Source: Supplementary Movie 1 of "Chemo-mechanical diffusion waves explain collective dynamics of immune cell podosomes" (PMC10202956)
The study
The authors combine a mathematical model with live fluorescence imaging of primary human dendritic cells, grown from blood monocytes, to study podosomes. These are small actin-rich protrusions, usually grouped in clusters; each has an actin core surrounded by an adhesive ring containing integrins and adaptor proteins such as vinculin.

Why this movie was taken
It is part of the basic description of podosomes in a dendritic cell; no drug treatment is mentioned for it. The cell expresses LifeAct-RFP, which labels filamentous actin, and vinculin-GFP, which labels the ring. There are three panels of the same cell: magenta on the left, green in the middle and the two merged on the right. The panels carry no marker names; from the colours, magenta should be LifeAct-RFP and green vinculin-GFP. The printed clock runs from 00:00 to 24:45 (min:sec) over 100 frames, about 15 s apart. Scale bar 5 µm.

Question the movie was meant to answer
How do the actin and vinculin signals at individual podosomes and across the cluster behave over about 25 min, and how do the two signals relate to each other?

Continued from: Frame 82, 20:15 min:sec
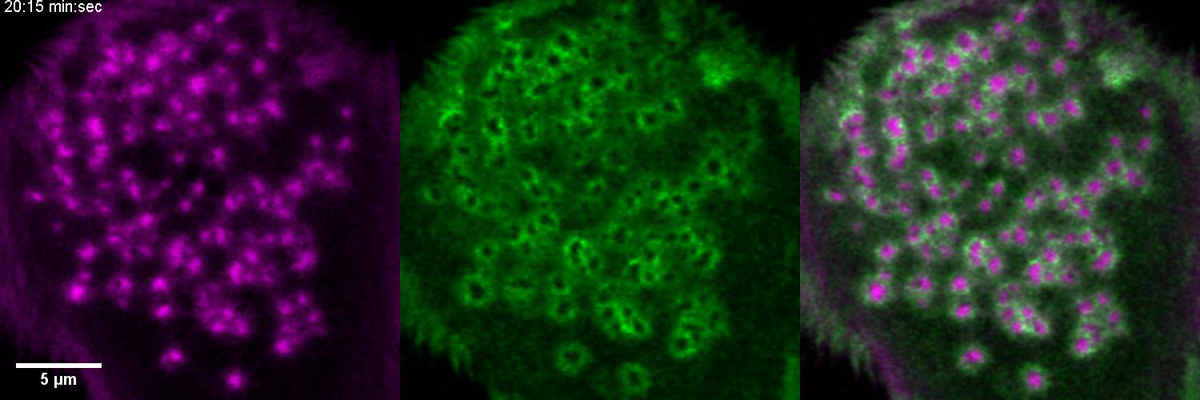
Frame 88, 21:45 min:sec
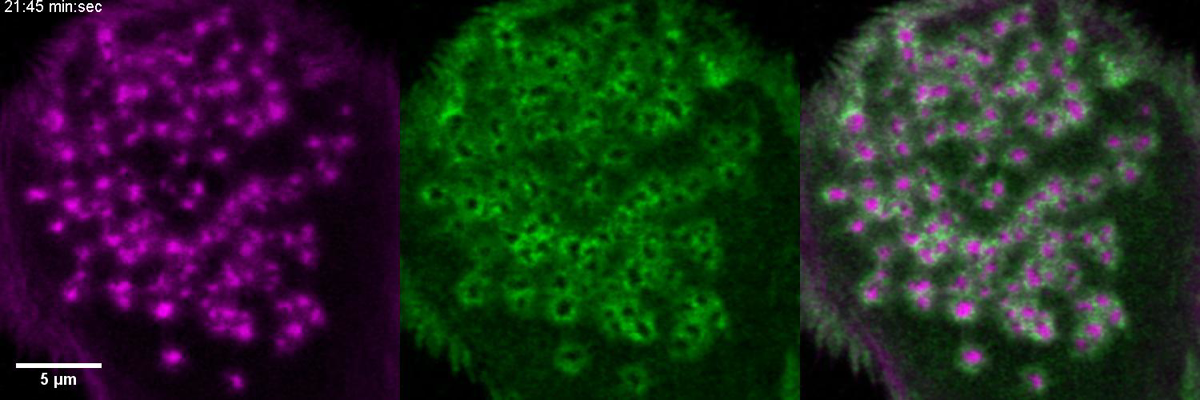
In the front interior, podosomes again break up close to others that strengthen. One strong core dims from about 20:45 and is haze by 21:15, and the core ahead of it spreads into a granular band by about 21:15–21:30. Between them, a neighbouring pair strengthens into an elongated core by 21:00–21:15 and persists. Vinculin here loses its clear rings and becomes a finer mesh.

In the central gap, a small core behind the established one enlarges by about 21:00–21:15, with a vinculin ring visible around it; the established core also recovers slightly. Even a sparsely surrounded podosome can therefore assemble a ring of its own, though a dim one where little radial network surrounds it.

Along the gap's right-rear border, separate cores merge into a band of small puncta and LifeAct haze, sharing a chain of vinculin rings and mesh, so actin spreads into the network as well as cores. Left-margin and left-rear podosomes change in opposite directions, and the rearmost isolated one loses core and ring together.

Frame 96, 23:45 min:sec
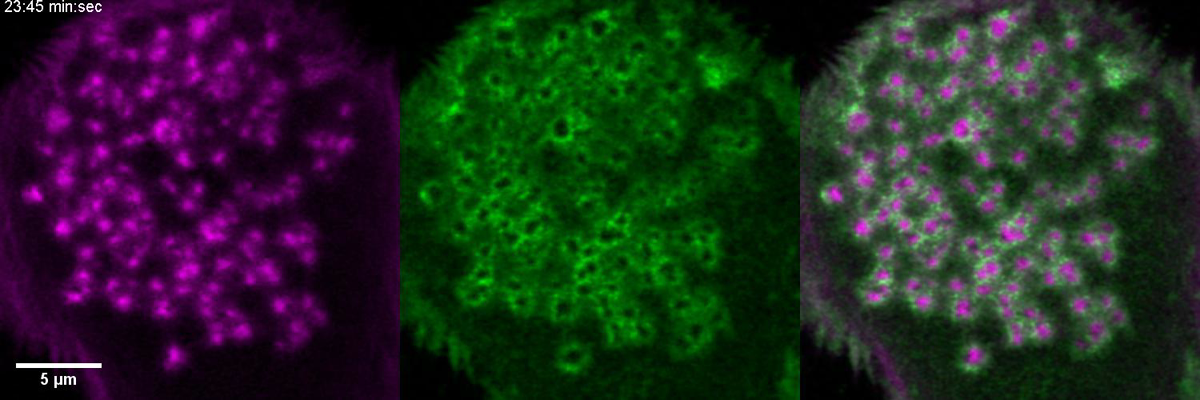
A podosome on the front border of the central gap is growing into one of the strongest in the cluster, and its ring loads as the core expands. Its core brightens in place from 22:00 and is large by 23:00. Over the same period, vinculin clears from a widening centre and concentrates in a crisp ring, fitting core push balanced by tension on the surrounding adhesions. An actin bar leading to the core from the left strengthens until about 23:00, then thins. It could be a radial cable or a stretched neighbouring core. By 23:30–23:45 the core's rearward side looks granular, possibly the start of break-up.

On the gap's rear border, cores and vinculin concentrate into a compact group by 23:30, while the band to its right loses both. Front-right cores break into puncta, and their clear vinculin rings fade. The rearmost isolated podosome loses core and ring by 23:00, while the other isolated one keeps both. Within the gap, one small core strengthens as its neighbour weakens.

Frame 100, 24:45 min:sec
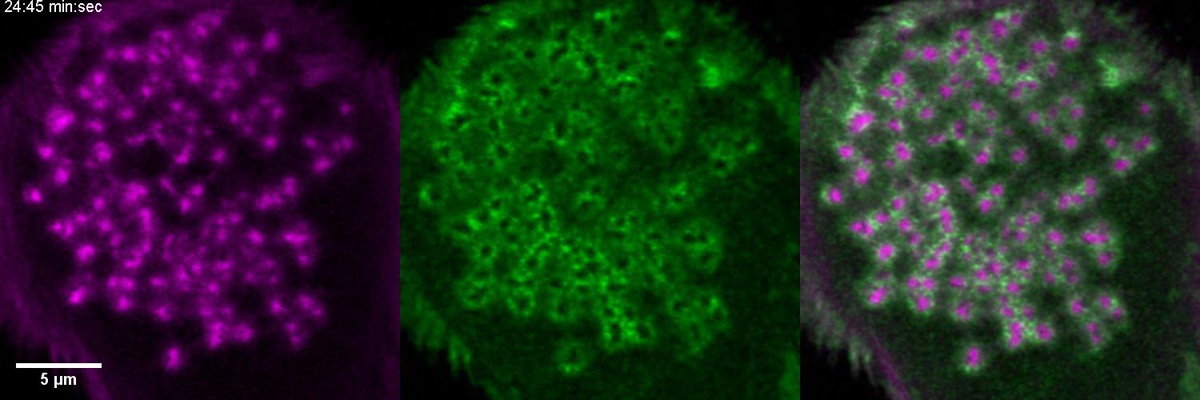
The large podosome on the central gap's front border completes its break-up, confirming that its granular look was the start of collapse. Its core dims from the rearward side by 24:15 and is reduced to scattered puncta by 24:30–24:45. The crisp vinculin ring blurs over the same frames, as expected if losing core push unloads the adhesions, but a small vinculin-poor hole is still there at 24:45, so the ground under the old core refills more slowly. The compact group on the rear border also disperses into many small cores, but keeps a fine vinculin mesh within its crowded surroundings.

Along the gap's left-rear border, a faint LifeAct arc strengthens into a nearly continuous band by 24:30, then becomes beaded by 24:45, while vinculin concentrates beside it. Actin may be assembling along cables joining neighbouring podosomes, although merged small cores could look similar. The small cores within the gap persist.

Across the movie, LifeAct and vinculin rise and fall together by neighbourhood with no lag resolvable at 15 s, and the outer vinculin mesh outlasts compact cores only briefly, by some 15–30 s on average. Neighbourhoods fluctuate irregularly and largely independently beyond about 2 µm, and these images alone cannot establish what couples them.

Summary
Podosomes are known to push on the substrate by polymerising actin in their cores, while radiating filaments, ventral ones bound by vinculin and dorsal ones crosslinked by myosin IIA (PMC6858452), link them to adhesions and neighbours. In this dendritic cell the cluster stays assembled for 25 min, with about 100–120 detectable cores, but its podosomes are continually rebuilt. Much of the centre and rear weakened by 01:30, recovered by 03:30 and kept gaining until about 07:00. After that, neighbourhoods rose and fell out of phase, with strong cores lasting just under two minutes on average. Crowded cores turned granular or hollow and broke up (07:45–10:45, 17:30–18:00). A podosome was rebuilt in the depleted central gap from 11:15, and a large one on the gap's front border loaded its ring by 23:00 and collapsed by 24:45. Some sites persisted throughout, while the right-rear edge was dismantled by 17:30 and the rearmost podosome by 23:00. Local actin sharing, signalling or cable tension could coordinate neighbours, but the movie does not show which.

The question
The movie answers most of this for one cell. Averaged over about half a micrometre, LifeAct and vinculin fluctuate together (correlation about 0.9), with no lag resolvable at 15 s. Within a podosome, vinculin rises around the growing core and is lost beneath it. The ring fades with the core; vinculin 0.6–0.9 µm out lasts 15–30 s longer, and the vinculin-poor hole is deepest 30–60 s after the core peaks. Vinculin follows the LifeAct haze around a core more closely than the core itself. Across the cluster, sites within 1–2 µm, about one neighbour spacing, tend to change together, and beyond about 2 µm correlation is weak. This agrees with earlier dendritic-cell work in which neighbouring podosomes fluctuated alike and distant ones did not (PMC5062568). Adjacent podosomes changing in opposite directions are no more common than expected from distant pairs, so apparent handovers are not evidence of transfer. The fluctuations are irregular, without a fixed period. Both signals shift in similar directions locally for a minute or two, which is compatible with short-lived waves but also with podosomes forming and dissolving side by side. Frame-to-frame brightness has been matched, hiding bleaching and whole-cell changes, and one unperturbed cell cannot establish the cause.

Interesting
1. About a quarter of strong cores leave a hollow site within 90 s of their peak (clear at 09:30–10:45 and 15:45). The branched centre may disassemble while the linear rim survives. I am moderately confident of the hollowing, less so of the cause; a ring of new small cores or a core rising out of focus could look similar. Fast 3D super-resolution imaging with labelled Arp2/3, α-actinin and cofilin would test it.

2. The isolated rear podosome fades once to about a quarter of its starting LifeAct (04:00), returns at the same site, then shows only partial dips and is present at 24:45; its core and vinculin change together throughout. The central-gap podosome also regrew where a weak one had faded. A remnant adhesion may mark such sites. I am confident of the regrowth, but not of a remnant. Imaging talin, integrin and Tks5 through the dips would test it.

3. Sparsely surrounded podosomes have dimmer rings than crowded ones with equally strong cores, yet their rings stand out just as clearly from their own centres. The extra vinculin in crowded areas therefore seems to belong to the shared mesh and overlapping rings rather than to better-loaded rings. I am fairly confident of the measurement, but brightness does not report tension. A talin or vinculin tension sensor, and cutting connecting cables by laser, would test it.

